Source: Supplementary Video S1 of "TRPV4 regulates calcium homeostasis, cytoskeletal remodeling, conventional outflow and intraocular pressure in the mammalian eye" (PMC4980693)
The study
The authors culture human trabecular meshwork (hTM) cells, which come from the tissue that drains aqueous fluid from the eye. They use drugs and substrate stretch to test what TRPV4, a cation channel, does in these cells.

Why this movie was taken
It records actin and calcium at the same time in living hTM cells, transfected with mApple-actin (labels actin) and loaded with the calcium dye Fura-2. The left panel, in red, appears to be mApple-actin and the right, multicoloured panel Fura-2; the paper does not state the layout or the colour scale. Printed labels give the bath: "Ringer" (saline) at the start, "GSK101" (GSK1016790A, a selective TRPV4 agonist) by the end. The matching figure used 5 nM; the dose is not stated for the movie itself. The circle marked "B:1" is an unexplained software mark, perhaps a background region. A 40x objective was used; frame interval, duration and scale are not given.

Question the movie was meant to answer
What, if anything, happens to actin and to calcium in these cells when the bath is changed from Ringer to GSK101, and how do the two compare in time?

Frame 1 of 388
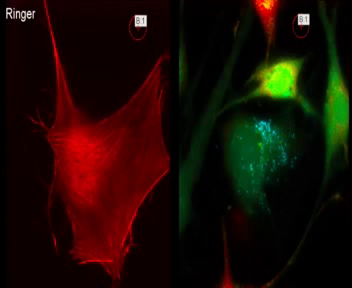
Trabecular meshwork cells are contractile, and their actin–myosin tension helps set how easily aqueous fluid leaves the eye. TRPV4 is a calcium-permeable cation channel in the plasma membrane, gated in other cells by swelling, lipid messengers and mechanical strain. Opening it lets calcium flow in, which could engage calmodulin, myosin light chain kinase or Rho signalling and so alter stress fibres. GSK101 will open it without stretch, testing whether calcium entry alone is followed by actin remodelling.

In Ringer, one cell expresses visible mApple-actin. It is widely spread and anchored, with fine stress fibres across its body, dense actin along its concave edges and tapered processes, an architecture that suggests resting tension between adhesions. Its neighbours appear only with Fura-2, so they are probably untransfected but can report calcium.

The Fura-2 signal already differs between cells: the small cell beside the transfected one and one at the field's edge stand out, while the transfected cell is dim apart from puncta around its probable nucleus, perhaps dye trapped in lysosomes. Without a colour scale, these differences could reflect calcium, dye loading or cell thickness, so each cell's own change from this baseline will be the useful measure.

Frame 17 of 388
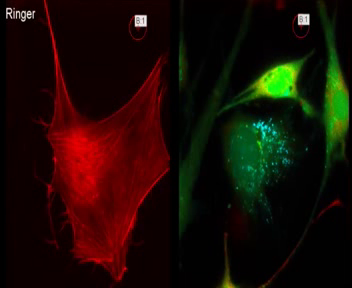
The cells are moving and one is already signalling in plain Ringer, so neither protrusion turnover nor a calcium transient can by itself be credited to TRPV4 agonist later. The neighbour at the field's edge pulls away from the small cell: the thin tether between them fades and is lost by frame 6. At frame 7 the small cell's Fura-2 signal shifts through its body and trailing processes, patchily over the nucleus, and clears within about three frames. A brief calcium rise is the likeliest reading, though the direction is inferred without a colour scale. Release of the tether's pull could have gated a mechanosensitive channel, but that is a guess from one coincidence. The edge cell has almost left view, so it is lost as a reference.

The small cell then extends a slender tip and better-defined trailing processes, probably by local actin assembly and new adhesion. In the transfected cell, fine actin protrusions come and go along one side while the long edge bundles and outline persist, so its periphery turns over within an anchored cell.

The transfected cell and elongated neighbour do not share the transient. Two thin processes flicker in hue repeatedly, which weak dye signal or movement could produce as easily as calcium.

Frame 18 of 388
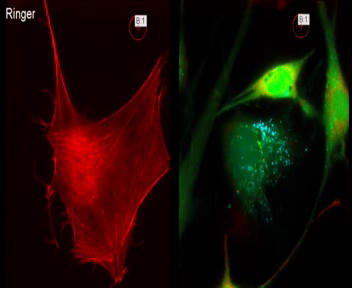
The transfected cell holds its tension-bearing architecture over this single frame step in Ringer. Its long edge bundles and the fibres converging on its basal attachment keep their positions, so no detectable contraction or release of its main anchors has occurred. Small differences at the basal tip and side protrusions fit the resting actin turnover already seen. The fibres near the base look slightly crisper, but a small focus change could explain that as easily as added actin.

Fura-2 shows no convincing rise in the cell bodies: the small cell and its elongated neighbour stay close to their previous signals. Some puncta in the transfected cell are displaced slightly, probably vesicle movement. The thin process below that cell shifts a little in hue, which is not reliable evidence of calcium entry given its weak signal. Without agonist, neither actin nor calcium has clearly left its baseline.

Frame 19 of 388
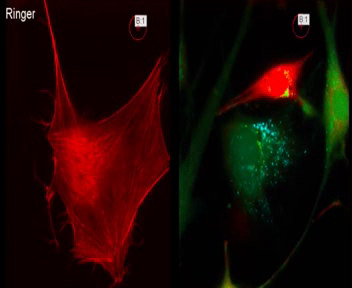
The small cell fires a second and stronger calcium transient while still in Ringer, twelve frames after its first. Within one frame step its Fura-2 signal shifts throughout the cell body, over the nucleus and along the attached processes. Without a colour scale the direction is inferred, but a spontaneous calcium rise is most likely, perhaps through store release or local channel opening, spreading freely into the nucleus. No tether is being lost this time, so release of a neighbour is not needed to trigger it. Membrane damage is possible, though the outline holds.

Puncta and a patch beside the nucleus shift less, as expected if some dye is trapped in organelles and does not sense cytosolic calcium. The bulge at the cell's lower corner also stays near baseline, so it may be poorly connected or belong to another cell.

The transfected cell and elongated neighbour do not follow, arguing against agonist arriving early or a wave between cells. The transfected cell's stress fibres are unchanged; the small cell's actin is unlabelled, so its response is unknown.

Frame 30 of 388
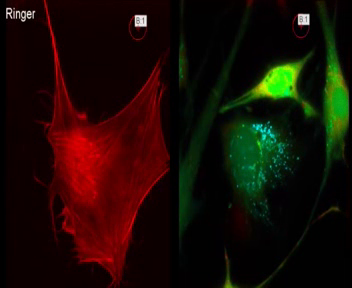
The small cell clears its calcium transient quickly: by two frame steps after the peak its body, nucleus and processes are back near their earlier signal, and they stay there. Such fast, complete recovery with the outline intact makes lasting membrane damage unlikely; pumps such as SERCA and PMCA probably removed the calcium. The corner bulge then has its own brief shift, after the cell body has recovered, and is back to baseline by the next view. That delay supports a poorly coupled compartment or a separate cell rather than simple spread from the body. The elongated neighbour and transfected cell show no matching shift.

Meanwhile the transfected cell pushes out a folded, actin-rich ruffle along its lower side, growing over several frames, and later a small tuft on its concave edge near the probable nucleus. Arp2/3-driven branched assembly is a likely cause. The main stress fibres hold, so protrusion here proceeds without agonist or a visible whole-cell calcium rise.

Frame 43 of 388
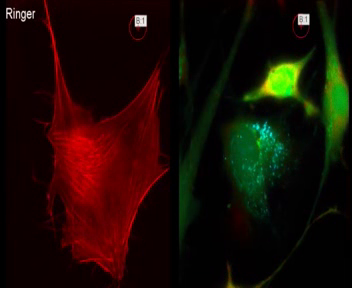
Both cells remodel their edges in Ringer, so retraction also belongs to the pre-agonist baseline. The small cell steadily reels in its long trailing process, slowing toward the end, and its body becomes more compact. Its Fura-2 signal shows no large shift meanwhile, so a sustained calcium rise need not accompany this withdrawal. Weakening rear adhesions and myosin tension are probable causes; a delayed effect of its two earlier transients remains possible.

In the transfected cell, the lower ruffle shrinks and largely folds away, while the concave-edge tuft broadens into a thin, lamella-like sheet. One side margin pulls inward near a corner attachment, leaving a small loop, probably because a local adhesion let go under tension. At the base, the thin arc between the transverse bundle and the basal tip fills and straightens into a thicker actin cable, so fibre geometry there is already changing before agonist. The other main stress fibres persist; those over the probable nucleus look crisper, though focus may contribute. Puncta gather closer to the nucleus, perhaps by inward vesicle transport.

The process of another cell below shows a brief, isolated Fura-2 shift, perhaps another spontaneous calcium event, which the others do not share.

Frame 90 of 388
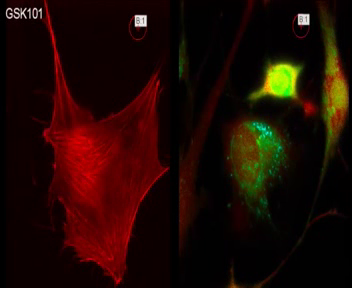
The cells raise calcium after the bath label changes to GSK101 at frame 55, but not together, which fits TRPV4-driven entry with different channel levels or store release. The long thin cell shifts first, within one frame step. The process below also shifts, though it flickered in Ringer. The elongated neighbour starts near frame 60, peaks through body and nucleus at 73, then partly recovers, probably through pumps or desensitisation. The small cell fires a strong, brief transient: its trailing process shifts at 60, its body and nuclear region at 63, and most of it has cleared by 68. The rise probably began in the process and spread inward. Its bulge flickers, then stays high from about frame 85. The transfected cell responds last: its nuclear region rises between frames 74 and 80, dips near 88 and recovers, while many puncta change less.

The transfected cell's long edge bundles persist, but the transverse bundle at its base fades over its inner half as oblique fibres beside it become clearer. Actin concentrates at the basal tip, then at a side corner, shortly after its own calcium rise begins. The tip had brightened as much at moments in Ringer and the base was already changing, so a calcium-triggered actin response is not yet established.

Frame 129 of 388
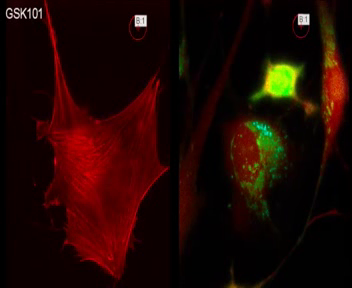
Under continued GSK101, the two largest responders pulse calcium on different schedules. The elongated neighbour shifts strongly near frames 101 and 114, recovers partly after each, and is rising again at the end. The transfected cell's nuclear region dips near frame 100, exactly as its neighbour peaks, then makes two rises of growing size, near 110 and 127, with a partial fall between. Repeated TRPV4 entry with store release and pumping is likely; the mismatch argues against a shared change in the bath. Rod-like and punctate compartments in both cells keep their earlier signal, consistent with trapped dye. The small cell's body only flickers, while its bulge is mostly high with brief falls.

The transfected cell rebuilds its periphery. A loop-like ruffle at the side corner, first seen shortly after this cell's initial calcium rise, more than doubles in area and spreads into a broader flap; further tufts emerge below it and on the opposite edge. Actin at the basal tip becomes less concentrated, which weakens the idea of lasting contraction there. Calcium may promote this ruffling, but it builds smoothly through the nuclear dips, and similar protrusions formed in Ringer. The long edge bundles hold, while oblique fibres at the base grow clearer.

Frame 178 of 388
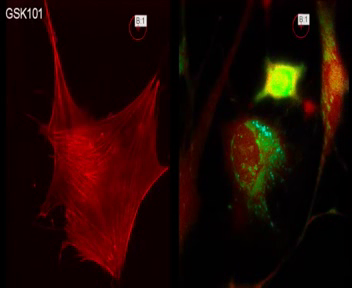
The cells raise and clear calcium in repeated cycles under GSK101. The elongated neighbour's Fura-2 signal peaks through nucleus and body near frame 134, falls well back by about 160, then shifts strongly again. The transfected cell's nuclear region falls, rises near 165, dips and rises again, on a different course. In other human trabecular meshwork cultures GSK101 also drives calcium oscillations, which depended on the sodium-passing channel TRPM4 and on store release (PMC9008486); the same loop could operate here, though this movie does not test it. The small cell's body rises twice: a modest, broad rise near 139–147 begins while its neighbour is still high, and a sharp one follows at 157. Its bulge is mostly high but falls back several times, without the body following.

In the transfected cell, the side-corner flap collapses to thin spikes and does not regrow when nuclear calcium rises again, while the tuft below becomes a sheet pulled out toward its tip and the opposite-edge tufts disappear. Actin protrusion therefore does not track each calcium cycle. The long edge bundles persist, and the fibres at the base lie more nearly parallel, a slow change with no step at any one pulse.

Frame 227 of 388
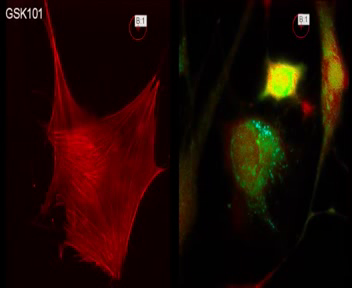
The cells go on pulsing calcium while GSK101 is still in the bath, each on its own schedule. The transfected cell's nuclear region spends most of the interval high, with a clear fall near frame 198 and a smaller dip near 214, then drops sharply at the end. The elongated neighbour climbs to a strong peak through nucleus and body near frames 205–210, drops by 220, and rebounds briefly before falling again. The long thin cell is lower overall but still pulses, near 195 and again near 215. Such staggered falls fit clearance and reopening within each cell better than a shared loss of agonist. The small cell makes a modest rise as the neighbour falls, and recovers in part, which could be chance. Its bulge dips briefly without the body following.

The transfected cell trims its periphery while nuclear calcium is mostly high: the side-corner spikes shorten, the lower tuft shrinks, and the opposite corner draws in slightly. Local retraction under tension is possible, but Ringer showed similar withdrawal. The long edge bundles persist. At the base the transverse bundle has largely gone, and parallel oblique fibres now run toward the basal tip, the outcome of a gradual exchange under way since Ringer.

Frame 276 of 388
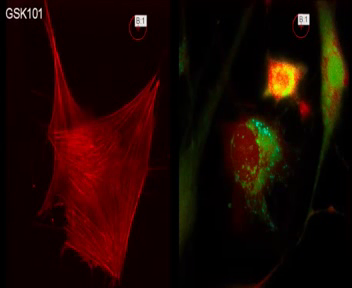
The cells keep cycling calcium under GSK101. The transfected cell's nuclear Fura-2 signal peaks near frames 239 and 251, falls deeply near 246 and 259, and climbs to another high by the end. Such quick recovery argues against lasting TRPV4 desensitisation; renewed entry, store release and pumping probably alternate. The elongated neighbour makes one moderate rise, near frame 248, just after the transfected cell's trough, then stays low. The small cell is quiet until it rises abruptly at frame 271, through body and processes; it holds high for about five frames and is already falling in the last view. The neighbour is low throughout, so this event is the small cell's own. Its bulge dips briefly without the body.

Across two of its calcium pulses, the transfected cell lets go of its opposite corner: the body edge, already drawing in, retreats most between frames 225 and 255, leaving a thin retraction fibre and a straighter margin. The retreat continues through the troughs and does not reverse. Calcium-activated calpain or myosin could weaken the adhesion, but corner release also occurred in Ringer. The long edge bundles and the oblique basal fibres hold, and fibres beside the released margin lie closer to the cell's long axis.

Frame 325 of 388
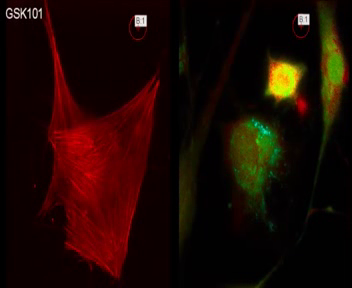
The cells go on pulsing calcium independently under GSK101, and pumps still clear each rise. The elongated neighbour makes its strongest rise for many cycles: within about three frames its body and nucleus shift almost completely, peaking at frame 295, and most of it has cleared a frame or two later. A smaller rise follows near 315. So abrupt an onset could be a store-release burst, though that is a guess. Meanwhile the transfected cell drains its own peak until the nuclear region resembles the cytoplasm beside it, rebounds near frame 306, and then wavers at an intermediate level. Slight defocus at the trough may exaggerate the drop. The small cell clears its earlier rise over about ten frames, makes a moderate rise near 311, and fires a brief sharp one at 324. Its bulge dips repeatedly, including while the body is raised. The long thin cell pulses near 290 and again at the end.

The transfected cell trims fine actin: spikes along its lower margin shorten, and the thin retraction fibre from the released corner is lost. This spans falling and rebounding calcium, so it resembles ongoing turnover more than a timed response. The main stress fibres hold as the peak clears.

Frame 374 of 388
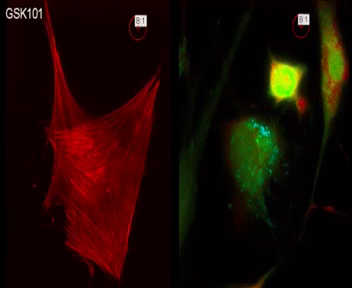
The cells keep pumping calcium down between pulses, and most end this interval low although GSK101 is still present. The small cell's sharp rise clears at once; it then makes only partial rises, near frames 335 and 364. The elongated neighbour makes one moderate transient, near frame 338. The transfected cell's nuclear region wavers, falls near 344, rises clearly once more near 351, then settles low. The branched process below the neighbour shifts with that pulse and again at the end, but it also shifts when the transfected cell is low, so the match could be chance. The bulge keeps its high-calcium hue but dims and shrinks, perhaps by retraction or dye loss.

The transfected cell draws its lower tuft inward yet lengthens a spike on its lower margin and, once nuclear calcium is low, forms a small fringe at the side corner. Protrusion resuming without a concurrent rise weakens a direct calcium trigger for ruffling, though local signals could be missed. The main stress fibres hold.

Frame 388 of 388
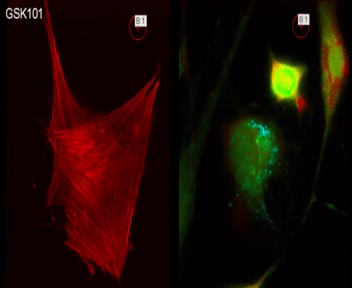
The cells still pulse calcium independently under GSK101, and clearance remains fast. The small cell makes one more transient through its body and nuclear region, peaking mid-interval and largely gone within a few frames. Its bulge dips briefly at that peak, again behaving as a separate compartment or cell. The branched process below the elongated neighbour loses its shift almost at once, so that too was a brief event. The transfected cell's nuclear region stays low, apart from a slight brief rise, and the elongated neighbour barely changes.

With nuclear calcium low, the transfected cell narrows its lower tuft and puts out a small new fringe on its long edge near the base, while its main stress fibres hold. Over the movie, GSK101 is followed by repeated, unsynchronised calcium rises, probably through TRPV4 plus stores and pumps. Peripheral actin keeps turning over, as in Ringer, without clear timing to those rises. The slower change is at the base, where a transverse bundle has given way to parallel oblique fibres; it began in Ringer, so agonist cannot be shown to cause it. One labelled cell without a vehicle control cannot settle that.

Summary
Trabecular meshwork cells hold tension through stress fibres anchored at adhesions. GSK101 opens TRPV4, letting in calcium that pumps and stores then handle, and which could feed back on actomyosin.

In Ringer (frames 1–54), the transfected cell turned over ruffles and spikes while its long edge bundles held. The small cell fired two probable calcium transients (7, 19), each cleared within a few frames, then retracted its trailing process. The label changed to GSK101 at frame 55. Calcium rose first in the long thin cell (56), then in the elongated neighbour (60, peaking at 73) and small cell (60–63), and last in the transfected cell (74–80). To frame 388 the cells pulsed asynchronously. The transfected cell's nuclear region peaked at least a dozen times, often 12–20 frames apart until 251, then more sparsely and weakly. Its side corner flared (90–129) and collapsed (129–178), its opposite corner released (mostly 225–255), and oblique fibres replaced the transverse bundle at its base.

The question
The movie answers partly. For calcium, cells rise repeatedly and without synchrony after GSK101. The transfected cell, neighbour and long thin cell were quiet in Ringer, so their change is clear; the small cell was not. In other human trabecular meshwork cells GSK101 drives oscillations that a TRPV4 antagonist prevents, and that depend on TRPM4 and store release (PMC9008486). Here, with no vehicle or blocker, the cause stays probable.

For actin, nothing abrupt follows the calcium rises. The side-corner ruffle appears shortly after the transfected cell's first rise, the best temporal match, but it grows through calcium dips and does not return with later pulses. Basal fibres turn gradually: their mean direction rotates about 30 degrees and their alignment increases. Roughly 12 degrees of this came before or around the label change. The outline shrinks about 9%, over a third of it already in Ringer. Crispness is a poor guide, because focus and video compression alter it. A slow agonist effect on actin is possible but not separable from a trend already under way.

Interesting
First, nuclear Fura-2 signal swings more than the granular cytoplasm beside it in the transfected cell (129, 276). This could mean nuclear calcium signalling, but trapped dye in organelles is as likely. Confidence is low; nucleus-targeted and cytosolic genetic indicators would test it.

Second, the elongated neighbour's nucleus and body advance along its long axis while the trailing end thins, resembling migration by nuclear translocation. It moves about twice as far per frame in Ringer (1–49) as over the rest of the movie, with a pause around the first agonist response. Calcium could restrain it, but one cell may slow by chance and the frame interval is unknown. I would track nuclei with vehicle, GSK101 and a myosin inhibitor.

Third, the small cell's first Ringer transient (7) comes just after a neighbour's tether to it is lost (6), suggesting that a change in pull opened a mechanosensitive channel. Its second (19) has no such partner, so the link is a guess. Either is unexpected, since resting human trabecular meshwork cells were reported to show no spontaneous calcium activity (PMC9008486). Deliberately releasing contacts, with and without a TRPV4 blocker, calcium-free saline or store depletion, would test it.

